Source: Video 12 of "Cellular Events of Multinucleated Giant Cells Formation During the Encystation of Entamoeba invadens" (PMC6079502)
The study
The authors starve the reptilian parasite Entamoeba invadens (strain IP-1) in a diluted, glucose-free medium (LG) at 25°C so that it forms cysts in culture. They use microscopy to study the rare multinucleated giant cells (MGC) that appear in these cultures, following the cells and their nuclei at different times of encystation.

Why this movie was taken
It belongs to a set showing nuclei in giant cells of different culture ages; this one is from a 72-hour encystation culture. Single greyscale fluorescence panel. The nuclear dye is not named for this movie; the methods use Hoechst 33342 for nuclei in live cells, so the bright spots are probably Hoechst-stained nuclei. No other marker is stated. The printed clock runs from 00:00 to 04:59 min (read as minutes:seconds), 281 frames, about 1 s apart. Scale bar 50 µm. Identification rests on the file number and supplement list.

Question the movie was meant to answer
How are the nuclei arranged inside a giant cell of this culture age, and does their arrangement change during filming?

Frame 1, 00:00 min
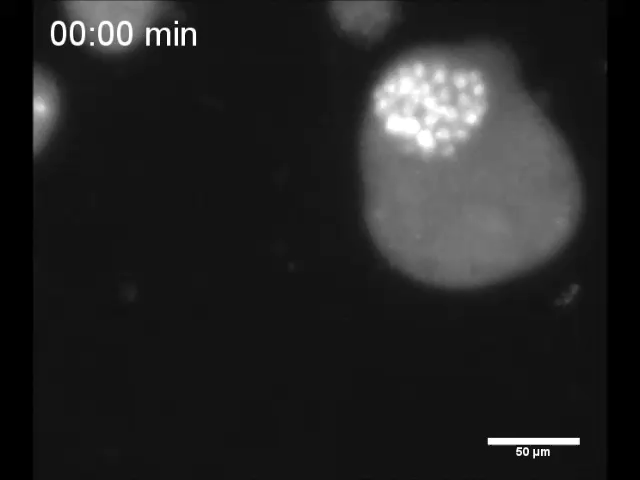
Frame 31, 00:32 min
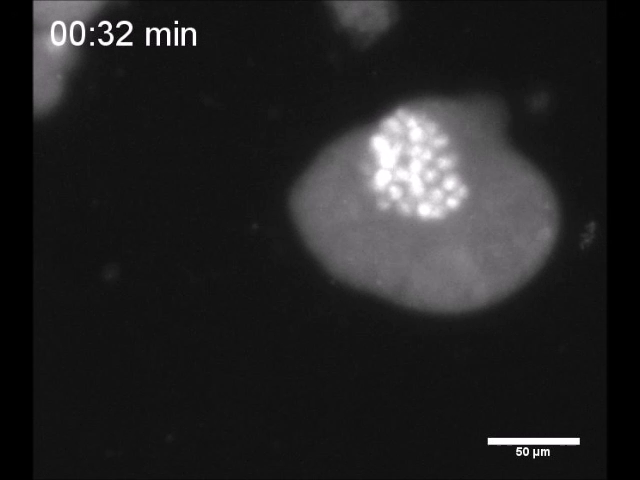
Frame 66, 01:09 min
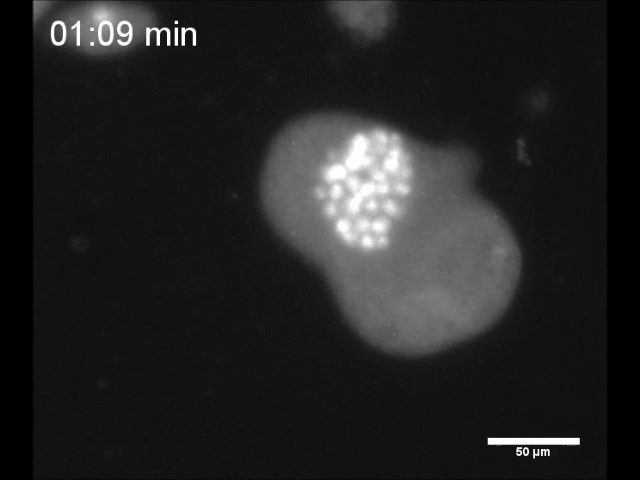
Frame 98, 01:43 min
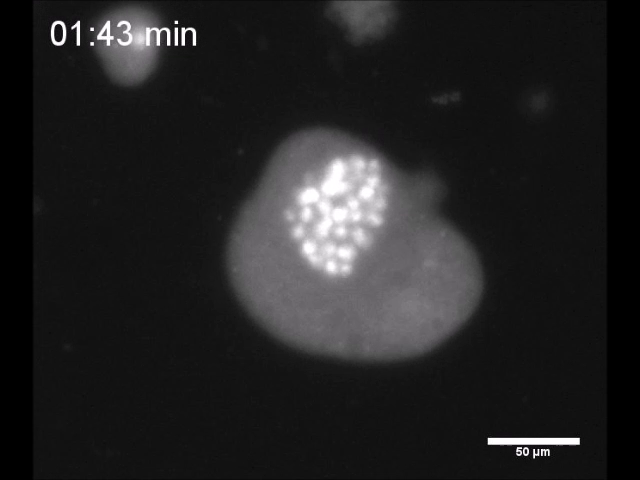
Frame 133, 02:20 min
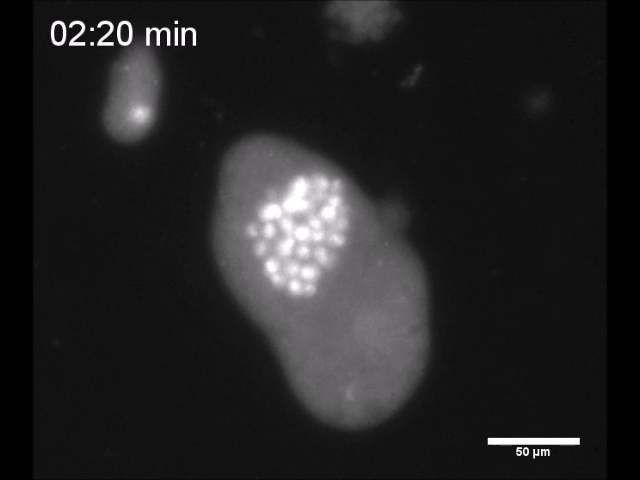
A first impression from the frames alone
Several tens of nuclei behave as one cohesive body in a streaming amoeba and never enter new lobes. Seen: the giant cell changes front repeatedly, and lobes open directly beside the nuclei. The nuclei still keep their neighbours, the central gap and the brightest bodies' places for five minutes, and no nucleus visibly enters a lobe. A granule streams past them meanwhile. Established: freely carried organelles in a streaming amoeba should mix. Inference: a mesh, shared membrane or internuclear linkage holds them. Engulfed cells kept together in one vacuole would also look like this, and then it would not be a true syncytium. The background gives no mechanism.

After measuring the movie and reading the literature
Clustered nuclei roll as one semi-solid raft
In one crawling giant cell of Entamoeba invadens, 32 tracked nuclei mostly keep their neighbours for five minutes while the whole cluster turns by about 160 degrees and the cytoplasm elsewhere in the cell deforms several times more; what holds them together was not tested.

What holds the nuclei together was not tested: there is one 72 h cell, no cytoskeletal or membrane label and no drug. What can be measured is whether they move as a body.

Late giant cells of Entamoeba invadens gather their nuclei in one place, which the source paper reads as a prelude to nuclear fusion. I followed 32 nuclei through Movie S12. They keep 80% of neighbour links over the whole movie and 87% over the last 160 frames, against about 14% by chance. Of 43 close pairs at frame 61, none had doubled its distance by the end. Meanwhile the cluster turned about 160 degrees, mostly in the first minute, by three measures. The first reader missed this.

The reader's refuting condition was that the cytoplasm might be equally coherent. I compared the cluster with cytoplasm disks of the same size. In 10 of 10 windows the cluster stayed closer to rigid motion than every disk (0.04-0.13 against disk medians of 0.21-0.33). Synthetic rigid cytoplasm reads 0.06-0.07, and the flow method agrees with nucleus tracks in 9 of 10 windows.

Some results limit the claim. The quietest disk deforms less than the cluster in 32 of 92 single comparisons, and the ring next to the cluster turns with it by about half. A raft dragging nearby fluid would do this, but so would a quiet pocket. The cluster is loose at first, and its area grows 24%. Nuclei are not barred from new ground: in two of nine windows 5 and 7 nuclei lie on it, as the cluster edge advances.

Other ages look different by eye. A 24 h group splits into three in about 22 seconds; 48 h nuclei are strung out and enter lobes; cytofission scatters nuclei. This is one cell per age, tracking failed there, and Figure 7D has 72 h cells with dispersed nuclei. An age trend is therefore a suggestion only.

Adhesion or a shared stiffer matrix is my best explanation, at about 60%. Jammed packing or a quiet pocket remains open. Engulfed cells are unlikely, since Figure 8 shows no vacuole outline.

The paper reports aggregation but, in what I read, not its mechanics. It calls such cells non-motile, yet this one travelled 189 um in five minutes. The nearest known case is human trophoblast syncytia, where clustered nuclei keep their positions. What is left as new is a coherent cluster rolling inside one crawling amoeba.

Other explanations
1. PASSIVE LOW-STRAIN POCKET OR JAMMED PACKING, no bond (about 27%). For: near slip is small and the near ring turns with the cluster. Against: no same-size cytoplasm disk stayed as coherent over 30 frames in any of 10 windows, and no tracked body left the cluster. Jamming without adhesion is not excluded.

2. ENGULFED CELLS OR ONE SHARED VACUOLE (about 5%). For: would turn as one body. Against: DIC of comparable cells (Figure 8A, E) shows no vacuole outline and 8Ea shows free nuclei beside a cluster. No membrane label, so not excluded.

3. WHOLE-CELL ROTATION (about 2%). Against: the dim tail stays on the upper-right to right side; cytoplasm summed over the cell does not turn 160 degrees clockwise.

4. ARTEFACT (about 3%). No repeated frames or jump; rotation agrees by three measures; synthetic flow control passes.

5. 3D TILT as the full explanation (about 3%). It may explain the 24% area change and early residuals.

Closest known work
NEAREST OPENED: PMC4911178 (passages), human trophoblast syncytia. Same: clustered nuclei keep their relative positions, moving only with the membrane, and clusters survive cytochalasin D and nocodazole; a model uses nuclear stickiness. Differs: slow cells, no rolling of a cluster through flowing cytoplasm, not an amoeba.

PMC6079502 (opened, source): same cell, aggregation reported, no dynamics.

PMC10543420 (passages): Entamoeba giant-cell review; repeats aggregation and polyploid nucleus, no cluster mechanics in the passages read.

PMC7641356 (passages): Cochliopodium cell and nuclear fusion; no cluster mechanics in the passages read.

Search openings only, not opened: PMC8865844, PMC7600787.

LEFT AS NEW: a measured raft-like rotation of aggregated nuclei in one motile Entamoeba giant cell, more coherent than its cytoplasm.

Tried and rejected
- Single-granule tracking in cytoplasm: 0-4 of 14 survived; not used.
- First flow comparison used one affine fit over all cytoplasm, an unequal area. It understated local strain (0.0115-0.016 against 0.032 in same-size disks) and hid the near ring's co-rotation; replaced by a check.
- My earlier statement that the surrounding cytoplasm does not turn with the cluster is withdrawn for the near ring.
- Tracking nuclei in S10/S11 failed; no dispersion rate claimed. The S10 spread value includes a trophozoite and is not used.
- Stray-nucleus search: no strong spots away from the cluster in frames 1-161; later high values cannot be separated from the touching trophozoite.
- Template drift check on debris failed; by eye the debris stays in place.

